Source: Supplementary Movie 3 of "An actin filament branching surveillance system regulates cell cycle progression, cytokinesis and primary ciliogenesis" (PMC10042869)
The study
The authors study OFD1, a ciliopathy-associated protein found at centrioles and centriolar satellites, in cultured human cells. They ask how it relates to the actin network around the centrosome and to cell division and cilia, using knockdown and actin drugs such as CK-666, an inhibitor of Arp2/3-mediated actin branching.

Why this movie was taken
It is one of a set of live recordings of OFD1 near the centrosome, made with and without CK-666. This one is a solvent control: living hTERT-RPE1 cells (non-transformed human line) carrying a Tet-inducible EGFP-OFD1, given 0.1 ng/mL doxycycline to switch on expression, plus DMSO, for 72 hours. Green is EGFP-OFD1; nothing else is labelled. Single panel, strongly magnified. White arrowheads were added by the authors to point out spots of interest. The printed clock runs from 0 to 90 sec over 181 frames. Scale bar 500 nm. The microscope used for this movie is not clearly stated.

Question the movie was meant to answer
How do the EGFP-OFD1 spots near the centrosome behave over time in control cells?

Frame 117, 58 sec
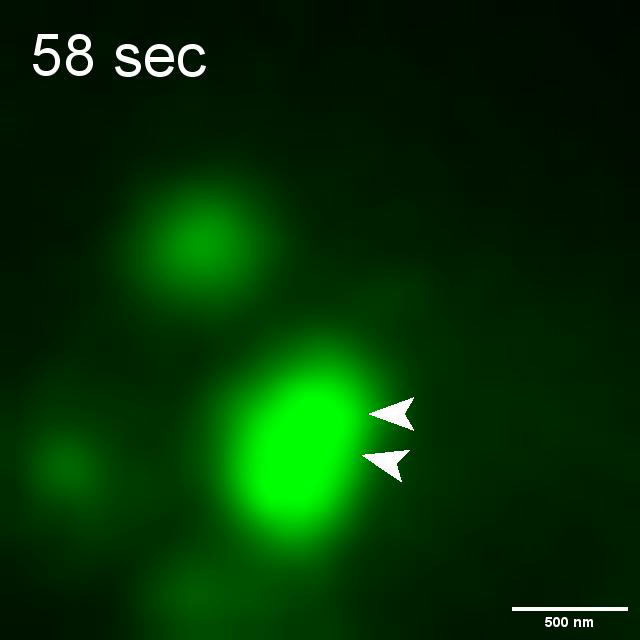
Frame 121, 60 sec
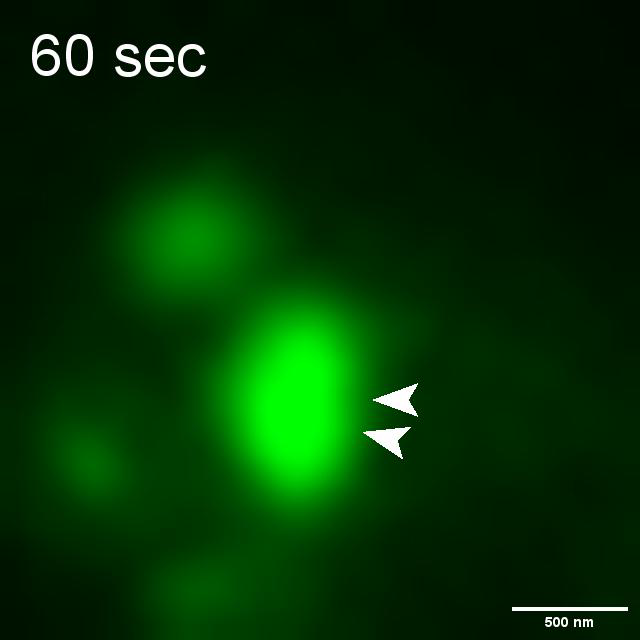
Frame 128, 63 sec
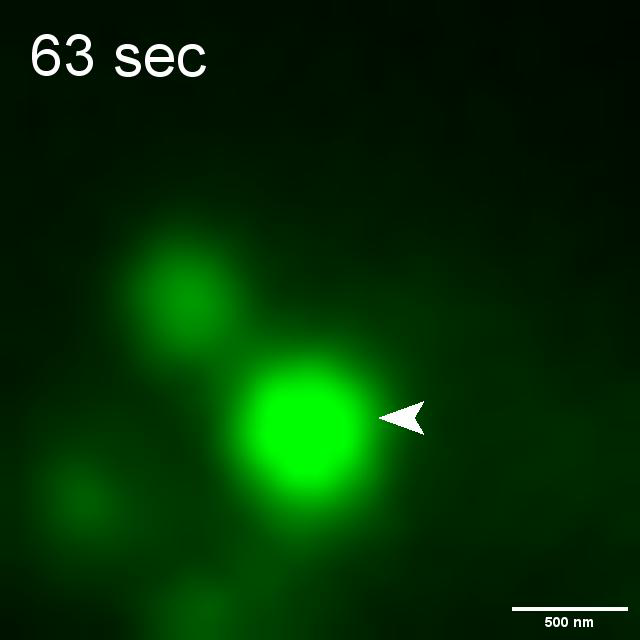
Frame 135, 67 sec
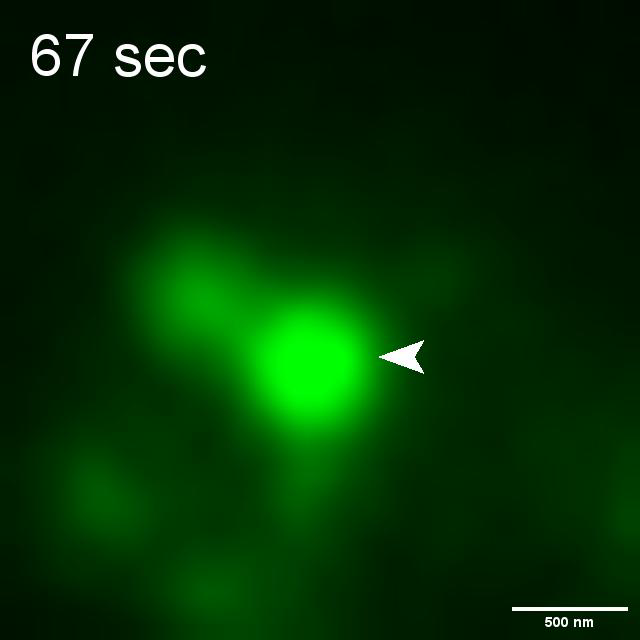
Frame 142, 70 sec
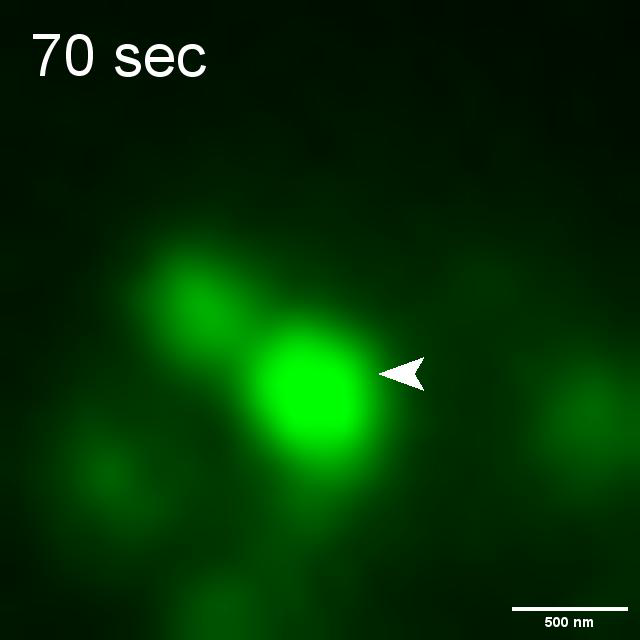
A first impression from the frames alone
The newly rounded body stretches toward the arm granule on contact, then rounds up closer to it. Seen: at 63 sec the body is nearly circular. At 64 sec the arm granule reaches it and the body is elongated along the line joining them. It stays oblique, with a slight waist, until 66 sec while the arm backs off, then rounds within about half a second, its lower end drawing in and its centre shifting about 0.2 µm toward the arm. Before merging the long axis was near upright or tilted the other way, so the new axis follows the contact. Inference: a soft body deformed through a transient bridge and then relaxing would do this, and the relaxation time would report its material state. Two linked granules swinging out of end-on alignment, or plain overlap with the arm at 64 sec, are alternatives, though overlap explains 66 sec poorly because the arm has already retreated.

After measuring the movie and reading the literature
Merged centrosome spot briefly turns oblong again
Once, just after two glowing protein spots beside the centrosome seem to merge into a round blob, the blob turns oblong for three seconds as a neighbour brushes past, and this looks more like two still-separate spots swinging around than a liquid drop being stretched, though the movie cannot settle it.

The test that would decide this, fast unsaturated 3D imaging, is not available, and there is one event in one movie. What follows is a caution about one scored fusion, not a material measurement.

OFD1 granules crowd around the centrosome, and the paper uses this control movie to argue that they fuse like liquid drops. The first reader saw the newly merged body turn oblong as a neighbouring 'arm' granule touched it, stay oblong after the arm backed off, then round up. The pixels confirm that. With the arm fitted separately, aspect ratio goes from 1.05 in frame 128 to 1.28-1.44 in 129-134 and to 1.10 in 135. It is not drift. The axis lies 13-25 degrees off the arm line, and the final shift is 0.16 um, mostly straight up.

The soft-body reading is not supported, though not excluded. A stretched drop should be pulled toward its partner and relax when released. Here the far end moves outward at contact, and a two-spot fit keeps its spacing at 70-80 px, 0.30-0.34 um, through six frames while the arm retreats. The two foci were 74-90 px apart before the supposed fusion. Rounding is one step. Elongation outlasts contact in 1 of 3 contacts of this pair; at the second, frame 149, there is a mild, brief elongation (1.25) not clearly aimed at the arm. In Movie 4 an oblong granule turns its axis by more than 60 degrees in a second with no neighbour in contact.

I therefore favour an unresolved pair of foci tilting into and out of view, at about 0.6. Against it: the body stays near-round from 67 to 90 s; in frames 128 and 135 the fit finds one bright focus with a faint tail, not a shortened pair; total signal falls 13% at 135, so focus may contribute. A blurred rod fits only slightly worse, and simulation shows the two are hard to separate. An isolated granule is already about 375 nm wide. If the pair reading is right, the authors' arrowheads become one at 63 s before coalescence was complete, and any true merger came at or after 67 s. That is inference.

Fig. 2b and Response Fig. 4 step from 60 to 70 s and skip the event; Supplementary Fig. 2 shows other experiments. The nearest paper, on pericentrin granules, reports apparent fusing and splitting in seconds and warns that such granules are too small for aspect-ratio measurement. What remains new is one OFD1 example of apparent fusion followed by re-elongation.

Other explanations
(1) Soft droplet stretched by a transient bridge, then relaxing: about 0.17. For: starts at contact; axis within 25 deg of the arm; at the second contact (149) a mild elongation of 1.25 versus 1.15 one frame later, although its axis is near 89 deg, about 70 deg off the arm line, in a fit whose arm width hit its bound. A liquid body this small could relax within one frame (fusion times about 30-1,800 ms for 3 um droplets, proportional to radius; PMC8514506). Against: plateau without decay, far end pushed outward, no visible bridge breakage at 134-135, only 1 of 3 contacts.
(2) Rigid oblong granule or hauled granule turning in 3D: about 0.13. In Movie 4 an oblong granule (aspect 1.2-1.3) turns from 96 to 131 to 163 deg over frames 44-46 with the nearest granule 187-212 px away. Shape cannot separate this from two foci.
(3) Focus change or saturation making most of the shape: about 0.07. Flux drop at 135 is for it; elongation below saturation is against.
(4) Plain overlap with the arm: about 0.03. Explains part of 129-130, not 131-134.

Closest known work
Nearest: PMC8349556 (opened). GFP-pericentrin granules near centrosomes appear to fuse and split within seconds; the authors say the granules are too near the diffraction limit to measure aspect ratios unequivocally. Same behaviour and same limit; different protein; no contact-stretch episode in the passages read. What is left as new: one OFD1 example in which an apparent fusion is followed by re-elongation at about the earlier spacing.
PMC6776500 (opened): CCDC66-positive satellites fuse and split with each other and the centrosome; no re-elongation in the passages read.
PMC7326281 (opened): cites satellite fusion and fission as liquid-like.
PMC8514506 (opened): droplet fusion and relaxation times in vitro.
PMC10607852 (opened): resolution and projection can mislead condensate analysis.
PMC10042869 (source): reports the fusion in general, not this event.

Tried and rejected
Whole-field drift as cause. Repeated frames: no frame difference below 1. Shared-width body-plus-arm fit, poor before frame 128. Single-ellipse fit misplaces the arm in many frames outside 128-148. Aspect versus arm distance after 128, r = -0.11: goes against a contact-driven shape but late arm fits are unreliable, so not used. Threshold-region steps in Movies 4 and 5 mostly reflect neighbouring granules joining and parting, so not counted. My earlier wording that contacts 149 and 156 leave the body 'round at once' was too strong for 149 (1.25) and is withdrawn. Six literature searches found no report of contact stretching in OFD1 or satellite granules; this covers only titles and abstracts of open papers.

